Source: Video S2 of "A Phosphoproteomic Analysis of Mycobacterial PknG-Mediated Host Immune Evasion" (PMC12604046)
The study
The authors infect RAW 264.7 mouse macrophages with Mycobacterium bovis BCG, either wild-type or lacking the kinase PknG, and compare host protein phosphorylation early in infection by mass spectrometry.

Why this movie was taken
It is a live-cell check of the infection conditions used for the proteomics, alongside images of fixed cells. The macrophages were grown to about 70% confluence in a glass-bottom dish and given wild-type BCG expressing GFP at a multiplicity of infection of 4. Green is the GFP of the bacteria; the grey image is transmitted light and shows the unlabelled macrophages. Single panel, confocal microscope, 63x oil objective. Imaging began 8 min postinfection; the printed clock (h:min:s) runs from 00:08:00 to 01:06:51 over 60 frames, about one per minute. No scale bar is given.

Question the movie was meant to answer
What happens between the bacteria and the macrophages during roughly the first hour after infection, and when?

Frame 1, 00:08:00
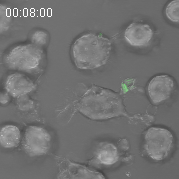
RAW 264.7 macrophages are professional phagocytes: receptors such as complement receptor 3 and C-type lectins bind mycobacterial surface lipids and sugars, actin pushes membrane around the particle, and the resulting phagosome normally matures toward the lysosome. The mannose receptor, important in primary macrophages, is scarce in this line (over 1000-fold less on phagosomes than in bone marrow macrophages, PMC4833182). From other work, pathogenic mycobacteria stall that maturation, partly through PknG. This movie, with wild-type BCG only, tests the earlier steps: when bacteria meet, bind and enter the cells. GFP reports where bacteria are, not whether they are inside.

At 8 min the encounter has just begun and is very uneven. Most macrophages are rounded and carry no GFP in this optical plane, although the dose averages four per cell. Much of the BCG sits in one bundle of rods, probably held together by its waxy, mycolic acid-rich envelope. Some of its rods show in transmitted light with little GFP, through weak expression or lying outside the confocal section. The bundle lies beside the spread central macrophage, outside its main body but next to a thin extension, so contact is likely and engulfment is not yet evident. That cell is well attached, with long, thin fibres on the opposite side that could be filopodia or retraction fibres. A much smaller bacterial signal lies at the edge of the large round macrophage above; it may be bound or just entering, which one plane cannot settle.

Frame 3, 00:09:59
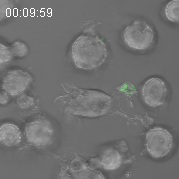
The macrophages are remodelling their edges vigorously, but no engulfment is evident yet. The central cell's body has drawn back from the BCG bundle, leaving fine processes near it, while fibres at the opposite end shorten, then reappear longer and curled within about a minute. That speed favours active actin-driven protrusions there and weakens the retraction-fibre reading.

The bundle stays together but shifts and reorients. BCG is non-motile, so tugging by attached thin membrane or simple fluid motion probably moves it. The macrophage on its other side now lies closer, so which cell will take it is open.

The small bacterial signal above follows the cell's rim as the cell narrows, supporting binding over chance overlap. A ruffle emerges close by in the last minute, but the neighbouring macrophage forms a cup-like indentation with no visible bacteria, so ruffling need not be a response to contact. The rounded pair beside them moves too far for ordinary crawling, so it is probably loosely attached.

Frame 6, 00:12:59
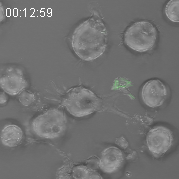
The upper macrophage gives the first plausible sign of uptake. Its body pushes into the ruffled region, and by about 11 min the small BCG signal, previously on the rim, lies just inside the cell outline, where it stays. Actin-driven membrane may be closing around the bacteria, but the cell lying over or under them would look the same. The weaker GFP probably reflects a focus change rather than killing, which is unlikely within minutes.

The central macrophage rounds up, probably through actomyosin contraction, while thin processes still reach toward the BCG bundle. On its far side, curled fibres give way to a brief ruffle, then straight, filopodia-like spikes. The bundle remains extracellular and drifts slightly away from the macrophage beyond it, weakening that cell's claim. A tether could be pulling it, but fluid flow remains possible. The thin strand below it now carries GFP, so what I took for a cell process is at least partly bacterial.

The neighbouring macrophage's cup largely disappears without visible BCG, suggesting spontaneous ruffling or macropinocytosis.

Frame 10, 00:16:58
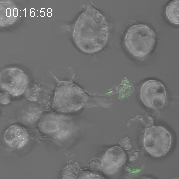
The central macrophage is moving away from the BCG bundle, so the processes I described as reaching toward it now look at least partly like a trailing tail. One long process loses contact with the granular material beyond it at about 16 min and shortens, probably as adhesions release and actomyosin contracts, while spikes rise elsewhere on the cell. The small BCG strand swings steadily around the bundle until it meets the tip of a thin process from this cell. The bundle turns too, but is not drawn closer. One-way rotation suggests pulling by a bound membrane tether, though flow could also do it. The bundle remains extracellular.

The upper macrophage becomes teardrop-shaped and carries its small BCG signal just inside its margin, which fits firm binding or early uptake but shows no inward transport.

A second BCG cluster appears by 15 min beside a lower macrophage, probably by settling or drifting into focus, and now lies close to its edge. Brief cups and ruffles on other cells still occur without visible BCG.

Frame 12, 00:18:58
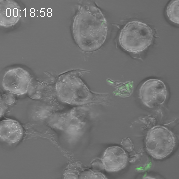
The GFP-BCG still makes contacts that do not hold. The strand slips past the tip of the central macrophage's process and keeps swinging the same way, while the whole bundle turns with it, like a stiff clump spinning in place. The process stays behind, so my suggestion that it tethers and pulls the strand now looks weak; flow or an unseen attachment fits better.

The second cluster leaves the edge of the lower macrophage within about a minute and drifts to the gap between two others, where a small part nears the rim of one. Proximity alone has therefore not meant firm receptor binding.

The upper macrophage rounds up, then pushes out a broad ruffle. Its BCG straddles the rim at about 18 min before lying just inside again, favouring surface binding or incomplete engulfment over completed uptake.

The central macrophage replaces its spikes with a curved membrane fold, probably actin-driven, away from the bundle. A lower macrophage shifts away from a lengthening fringe of fibres, probably retraction fibres.

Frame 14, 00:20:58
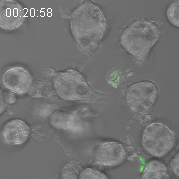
The macrophage beyond the main BCG bundle now makes the clearest move toward it. A thin process from that cell reaches the bundle's edge by about 20 min, and a minute later the rounded body has spread and shifted over, its tapered end lying just short of the bacteria. This fits receptor contact triggering actin-driven protrusion, though spontaneous spreading is possible, since the bacteria-free macrophage above also goes from round to teardrop-shaped. I had discounted the cell beyond the bundle too early. The bundle drifts slightly away as its strand swings over the top, so it is not being reeled in and remains extracellular.

The second cluster swings upright, then holds its place for a minute between granular cell material and the lowest macrophage. That cell moves up against it, and a small branch of BCG now overlaps its rim, suggesting early binding.

The upper macrophage keeps its bacteria just inside its margin, beside a new curved fold or vesicle; ruffling or macropinocytosis could produce this, and internalization remains unproven.

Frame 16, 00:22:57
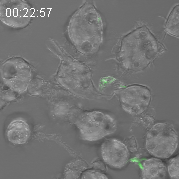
The main BCG bundle is now cradled between two macrophages. The central cell spreads abruptly in the last minute, flattening so that its edge borders the bundle while its thin process runs beneath it to meet a process from the cell beyond. I read that process as a trailing tail, but it now lies along a spreading front. Actin polymerization with new adhesion probably drives this; contact may trigger it, but the bacteria-free macrophage above also spreads, so the cause is open.

The strand's one-way swing breaks. It turns back to meet a thin process from that upper cell at about 22 min, then swings down to the rim of the cell beyond the bundle. This weakens steady flow and favours transient membrane tethers, though none is resolved.

The second cluster pivots at the lowest macrophage's rim until its other end touches a neighbour, so two cells now contact it. No engulfment is evident in either cluster, and the upper macrophage's BCG remains at its margin.

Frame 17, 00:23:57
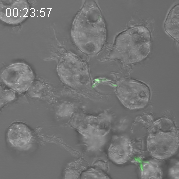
The main BCG bundle now bridges two macrophages. The central cell's spreading reverses within a minute as its body draws back to an oval, probably by actomyosin contraction, yet the bacteria move with it. One end meets its edge, while the strand stays at the tip of the cell beyond as that cell shifts inward. The bundle opens into an arch between them, which fits adhesion at both ends and pulling by both cells, though passive turning could look similar. The bacteria remain extracellular.

Membrane activity is also strong without visible BCG: one lower macrophage shifts its bulk and throws up a broad ruffle, its neighbour to the right forms a large rounded cup or vacuole, probably by macropinocytosis, and the upper bacteria-free cell tapers again.

The second cluster keeps a branch along the lowest macrophage's rim but loses clear contact with the other cell, so only one attachment looks durable. The upper macrophage's fainter BCG stays at its margin, beside a rounded vacuole that need not contain it.

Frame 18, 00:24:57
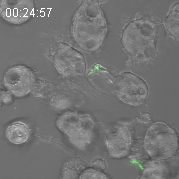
The main BCG bundle now seems mechanically linked to both macrophages. The central cell and the cell beyond shift the same way, toward the upper macrophages, and the bundle travels with them, one end still near the central cell's edge and the strand at the other's rim. The remaining cells show no common displacement, so stage drift is unlikely, and adhesion through thin membrane fits better than free flow. A process from the cell beyond now runs toward the arch, while a fine membrane line borders its open side. Strand and bundle keep the short, GFP-free spacing they have held since 12 min through all their turning, so they still behave as one clump, probably joined by rods or thin material with little GFP. Neither end is engulfed.

The second cluster's branch no longer lies along the lowest macrophage; only a tip meets its rim, so I overstated that attachment's durability.

Without visible BCG, the ruffled lower macrophage now holds two rounded hollows, as expected if ruffles fold into macropinocytic cups, while its neighbour's cup largely disappears. The upper bacteria-free cell withdraws its taper and rounds up, away from the bundle. The upper macrophage's faint BCG remains marginal.

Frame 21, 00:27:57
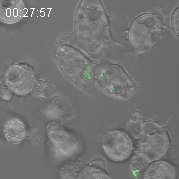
The two macrophages now appear to be engulfing and dividing the main BCG bundle, the strongest sign of uptake so far. The cell beyond the bundle spreads over the strand by about 26 min; the strand hardly moves while the cell margin advances past it, as expected if actin-driven membrane closes around bound bacteria. By 27 min a second fragment also lies within that cell. The central cell elongates to meet it, and the largest piece shifts toward the central cell, reaching its side of the junction by 28 min. Strand and bundle keep their old spacing until 26 min and come apart only after that, as the two cells press together, perhaps because opposing pulls break the clump. The bacteria lie among intracellular granules in focus, favouring internalization, but overlying membrane or unsealed cups remain possible.

The second cluster leaves the lowest macrophage's rim, then one branch borders a rounded protrusion from the neighbour above, so binding is still changeable. A lower macrophage without visible BCG loses its ruffles and rounds up, while the upper macrophage's faint BCG stays marginal.

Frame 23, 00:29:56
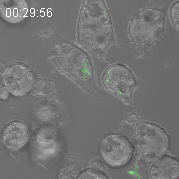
The two macrophages now separate, each carrying off its share of the main BCG bundle. A gap opens between them by about 29 min and widens as the cell beyond rounds up, probably by actomyosin contraction. Its fragments travel with it, while the largest piece stays inside the central cell's outline, and no GFP bridges the gap. This shows that the bundle was truly divided and that each cell holds its bacteria firmly, strengthening the case for uptake. Firm surface binding could still carry bacteria along, so sealed phagosomes remain unproven.

The central cell loses its broad fold on the far side, and a small, faint BCG fragment appears outside it and moves toward its edge, perhaps a new encounter.

The second cluster fails to hold its neighbour: the rounded protrusion collapses within a minute, leaving the bacteria mostly in the open with one tip near granular material. That neighbour's large hollows also shrink, so they were probably transient cups or vacuoles. The upper macrophage's faint BCG stays marginal.

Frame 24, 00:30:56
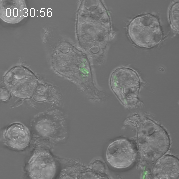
Both macrophages that divided the main BCG bundle keep their shares as the gap between them widens, further strengthening the case for uptake. In the cell beyond, the fragments along one side travel with the moving body, but the lower piece shifts farther, into the tapered end, and dims. It may be carried in flowing cytoplasm or tilting out of focus; sealed phagosomes remain unproven. The central cell's largest piece stays put near its margin. The faint fragment outside that cell is no longer visible, so a new encounter is unconfirmed.

The second cluster stands upright and moves into the narrow space beneath the neighbour's granular lower end, near the lowest macrophage's rim and at the edge of the field. Renewed binding is possible, engulfment is not evident.

The biggest movement involves no visible BCG. Two overlapping lower macrophages shift the same way within the minute, one by most of a cell diameter and its neighbour, which carries a broad, thin skirt, by about half, while cells beside them barely move. Crawling is rarely that fast, so both are probably weakly attached and mechanically coupled; fine strands drawn out between them as their overlap lessens support a link.

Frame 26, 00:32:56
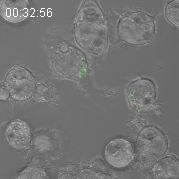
The upper macrophage's faint BCG now lies just outside its margin after the cell tapers, so I overstated early uptake there. These bacteria were probably only surface-bound or overlapped by the cell, and they may still be held by unresolved membrane. The upper bacteria-free macrophage extends a process to this cell, shifts closer and raises filopodia-like spikes near the bacteria without visible contact.

Firm retention contrasts in the two cells that divided the bundle. The cell beyond rounds up and moves away by over half its diameter, and its fragments go with it. The central cell also keeps its share, now spread into a looser line along its inner margin. Its body contracts while its tail lengthens and bends toward the departing cell, perhaps stretched by a remaining link. Sealed phagosomes remain unproven.

The second cluster drops from view, most likely by drifting out of the field, since it already lay at its edge; a focus change or uptake out of sight cannot be excluded. The skirted lower macrophage keeps moving toward the cell linked below, skirt and body together, so even this broad skirt is not a firm anchor.

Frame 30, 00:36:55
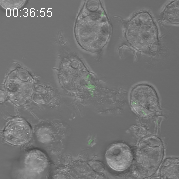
The upper macrophage recovers its faint BCG. As the cell widens, the bacteria go from just outside its margin to the rim by about 34 min, then stay inside the outline from about 36 min. They were probably held by unresolved membrane all along and are now being covered by an actin-driven protrusion, though the earlier reversal means overlap alone cannot prove uptake.

The central macrophage turns its retracting tail into a broad, thin, granular sheet reaching toward the cell beyond, probably a new lamella. Its BCG moves with the cell and gathers at the base of this sheet, still firmly held but not carried deep inside. The cell beyond keeps both pieces; the lower one brightens again within a minute, so its earlier dimming was probably focus. From about 35 min a loose bundle of fine rods with little GFP tumbles in from outside the field, and by 37 min it spans the space between this cell and the macrophage below. It is probably BCG that is weakly labelled or mostly out of the confocal section, so a macrophage without GFP need not be free of bacteria; cell debris is also possible.

A small BCG clump with granular material appears in the open at about 37 min. It carries only a small part of the second cluster's GFP, so it is at most a fragment of that cluster.

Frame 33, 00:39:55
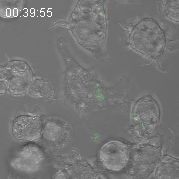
The central macrophage now spreads around its BCG rather than only holding it at its edge. Over three minutes its rounded body flattens onto the glass and draws a taper toward the upper macrophage. The bacteria advance with it, keeping their grouping, and end up between granular cytoplasm and the thin lamella. This further favours uptake as a clump, though bacteria on the dorsal surface would look similar. The lamella sends fine fibres to the cell beyond at about 39 min, then draws back a minute later, so this renewed contact is brief.

The cell beyond shifts onto the granular edge of the macrophage below, and both BCG pieces travel with it. The weakly fluorescent rod bundle beside it tumbles free, swings back close at about 39 min and is away from the cell again by 40 min, so this contact did not become capture.

The upper macrophage's BCG stays just inside its margin. The open clump turns, then remains extracellular and nearly still, probably settled on the glass.

Among bacteria-free cells, a lower rounded macrophage presses against its skirted neighbour, withdraws, then returns with a ruffle, again showing that such activity needs no visible BCG.

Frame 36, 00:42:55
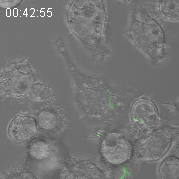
The central macrophage now translocates with its BCG. Its body flows into the lamella facing the cell beyond, while the opposite tail stays anchored near the upper macrophage and stretches thin, as expected if actin drives the front and adhesions still hold the rear. The bacterial group advances as a unit behind the front, which further supports secure retention, though not a sealed phagosome. The cell beyond rounds up, and its two BCG pieces come closer together along its lower margin.

The open clump turns upright by about 42 min as thin granular material extends around it, so it was less settled than I suggested. This could be a macrophage process making contact; its source is unclear. The round macrophage beside it enlarges a hollow on the facing side, perhaps a cup or macropinosome, but no GFP lies inside.

A large BCG bundle enters below that macrophage, reorienting as it passes its rim. It comes in at the side of the field where the second cluster was last seen about ten minutes earlier, with the same branched shape and similar GFP, so it is probably that cluster drifting back rather than a new delivery. Binding is unproven. The upper macrophage's faint BCG stays marginal.

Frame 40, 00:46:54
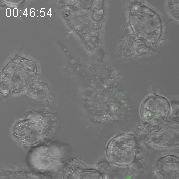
The central macrophage now captures the open BCG clump, the clearest second encounter of the movie. Its lower edge reaches the clump by about 44 min. The bacteria move toward the cell body mostly in the first minute, then more slowly, ending inside the outline beside bright granules. The granular material around the clump earlier was therefore probably this cell's own process. Actin-driven extension followed by retraction with bound bacteria fits best, though an unsealed cup is possible. The cell takes this load while still carrying its first group, which spreads apart, so earlier uptake has not stopped further capture.

The upper macrophage's faint BCG shifts from rim to interior at about 46 min and stays near a vacuole, its first hint of inward transport, although reshaping could mimic this. In the cell beyond, both pieces draw together, deeper from the margin, favouring internalization.

The upper bacteria-free macrophage meets a different target: a small rounded body with a thin granular skirt and no GFP appears beside it by 45 min, touches it a minute later and is partly overlapped by 47 min. This is probably a small macrophage or a cell fragment; whether it is being engulfed is unclear. The large BCG bundle drifts away past the round macrophage without binding, while that cell's hollow shrinks, as a transient macropinosome would.

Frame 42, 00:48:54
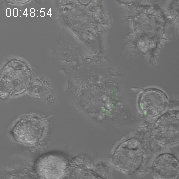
The central macrophage draws its newly captured clump further in, strengthening the capture reading. The clump holds its place until about 48 min, then shifts toward the first bacterial group beside bright granules. The whole body moves the same way, but the gap between the two loads also narrows, so some inward transport is likely. Its long tail buckles into a fold and is largely gone a minute later, probably released and pulled in by actomyosin.

In the cell beyond, both BCG pieces return to the margin and separate. I overread their deeper position as favouring internalization, since rotation or reshaping of a round cell would do the same. They still stay with it while it raises a thin crescent-shaped ruffle.

The upper macrophage's faint BCG stays inside as that cell broadens around it. The large bundle leaves the field unbound. Nearby, the round macrophage forms a ringed hollow that flattens within a minute, without GFP, and the skirted macrophage pulls in its skirt, so remodelling continues in cells without visible bacteria.

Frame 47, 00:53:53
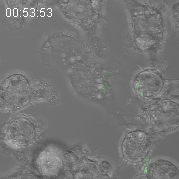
The central macrophage now crawls away with both bacterial loads, reversing its recent direction. A granular lamella rebuilds on the side toward the upper macrophage and broadens from about 51 min, while the rear, facing the macrophages below, thins into a drawn-out tail. This fits actin-driven advance with adhesions still holding behind. The captured clump closes on the nearer part of the first group beside bright granules by about 51 min, and from 52 min the two cannot be told apart. This strengthens the case for inward transport, but whether these granules are phagosomes or lysosomes is unknown. One slender rod of the first group does not join them and stays out toward the cell beyond.

The cell beyond shifts over half its diameter toward the upper bacteria-free macrophage and raises filopodia-like spikes there; its BCG travels along the same margin.

A large bundle is back by about 51 min, probably the one that left, so its departure was not final. It remains in the narrow gap between two round macrophages, suggesting binding or trapping, without evident engulfment. One of them keeps a GFP-free ringed vacuole for minutes, and the skirted macrophage re-extends ruffles without visible BCG.

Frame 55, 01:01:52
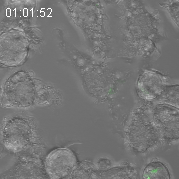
A macrophage near the lower edge now takes up the large BCG bundle, the clearest late capture. The bundle first swings beneath the round macrophage above it at about 55 min, then passes to the lower cell's edge by 57 min. It overlaps that cell a minute later and lies inside its rounded outline by 61 min, where it remains, partly as two groups. This fits receptor binding and actin-driven engulfment within minutes, although bacteria lying on the cell's top surface would look similar. If the bundle is the second cluster, this is probably the same lowest macrophage it touched without lasting hold at 21–25 min, so one cell can let bacteria go and later take them. The first cell never held the bundle, so proximity alone was again insufficient; it loses its vacuole and spreads against its granular neighbour.

The central macrophage abandons the lamella facing the upper macrophage, which thins into a tail by about 61 min as the body shifts the other way, so its earlier "crawling away" was a temporary reversal. Most of its BCG stays in one compact, dimmer group, but the slender outlying rod is drawn farther out, its tip nearing the cell beyond by 60–61 min. Not all of its load is therefore moving inward. The cell beyond retains BCG at its margin; its final dimming probably reflects focus rather than killing. Faint GFP reappears in the upper macrophage.

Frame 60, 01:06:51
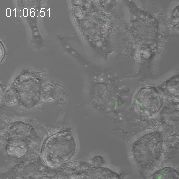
The macrophages end the hour still motile and keeping the BCG they captured. The cell beyond moves over half its diameter toward the macrophages below, mostly by 64 min, and its bacteria travel with it. From about 63 min their GFP returns as a line just inside the margin, so the earlier dimming was focus or tilt, not killing. Holding through repeated moves favours uptake, but this persistent marginal position shows no inward transport.

The central macrophage flattens and flows toward that cell while its tail, still reaching toward the upper macrophage, stretches thin, as expected with actin-driven advance and lagging rear adhesion. Its main BCG group stays in the advancing body; the outlying rod fades from view by about 65 min, through focus, tilt or loss. The late-capturing cell slides partly out of the field with its bundle still inside its outline. The upper macrophage's faint BCG persists, with a second spot near the field edge.

Several bacteria-free cells keep ruffling, so BCG uptake over this hour was uneven and staggered. GFP cannot show whether phagosomes sealed or stalled maturation.

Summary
RAW 264.7 macrophages take up BCG by binding its surface and pushing actin-driven membrane around it (known from other work). Here, contact came early but lasting capture was slower. At 8 min the main BCG bundle lay beside the central macrophage and a small signal sat at the upper macrophage's rim. Until about 20 min the bundle turned and drifted as one stiff clump while the macrophages ruffled and changed shape. From 20 to 25 min the central cell and the cell beyond both contacted it, and it came to travel with them. At 25–28 min they spread over the bacteria and divided the bundle; by 30 min they had parted, carrying its GFP roughly two to one, and both still held BCG at 67 min. The central cell captured another clump at 43–47 min and drew it toward part of its first load by about 51 min. A lower macrophage took in a large bundle at about 57–61 min; this was probably the second cluster, which had touched cells at 17–25 min and left the field at 31 min. The upper macrophage's faint BCG stayed mostly marginal. Bacteria that stay with moving cells are probably internalized.

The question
BCG meets macrophages from the first frame, but contact is often brief. Probable uptake is staggered: 25–30 min for the main bundle, 43–47 min for the open clump and 57–61 min for the late bundle. Many macrophages show no GFP in this plane throughout. The movie answers partly. It shows contact, retention and their timing well: compare 00:20:58 (bundle outside), 00:29:56 (shares in two separated cells), 00:42:55 (clump still outside) and 01:06:51 (BCG retained). It cannot prove internalization, because one optical plane and GFP do not separate sealed phagosomes from surface-bound bacteria. Some rods seen in transmitted light carry little GFP, so cells without GFP are not certainly uninfected. It cannot show PknG's role or phagosome maturation, having no mutant or compartment marker.

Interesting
1. Two macrophages split one BCG bundle (25–30 min). The strand and the bundle kept a fixed spacing for about 14 min and came apart only once both cells had spread over them. Clumping could make the dose per cell uneven, and opposing pulls could share it out. I am confident of the division, less of the force. Compare dispersed with clumped BCG, and image membrane and actin in 3D with and without actomyosin inhibitors.

2. The central macrophage captured a second clump while carrying its first load, as many neighbours stayed apparently empty. Early uptake may leave capture capacity intact or even promote it, or this cell may simply have met more bacteria. The second capture is likely real; any priming is a guess from one cell. Track many cells, scoring uptake per contact by prior load, with antibody added outside to mark uninternalized BCG.

3. BCG in the cell beyond stayed mostly near its margin for over 35 min, while most of the central cell's BCG came together and one slender rod stayed near its edge. This could reflect delayed inward transport, unsealed cups or cell geometry; confidence is low. Phagosome size may matter: in macrophages fed beads, 3 µm phagosomes moved steadily to the nucleus while 1 µm ones often moved back outward (PMC5719076). Image z-stacks with membrane, microtubule, Rab5 and LAMP1 markers, comparing wild-type with PknG-lacking BCG.

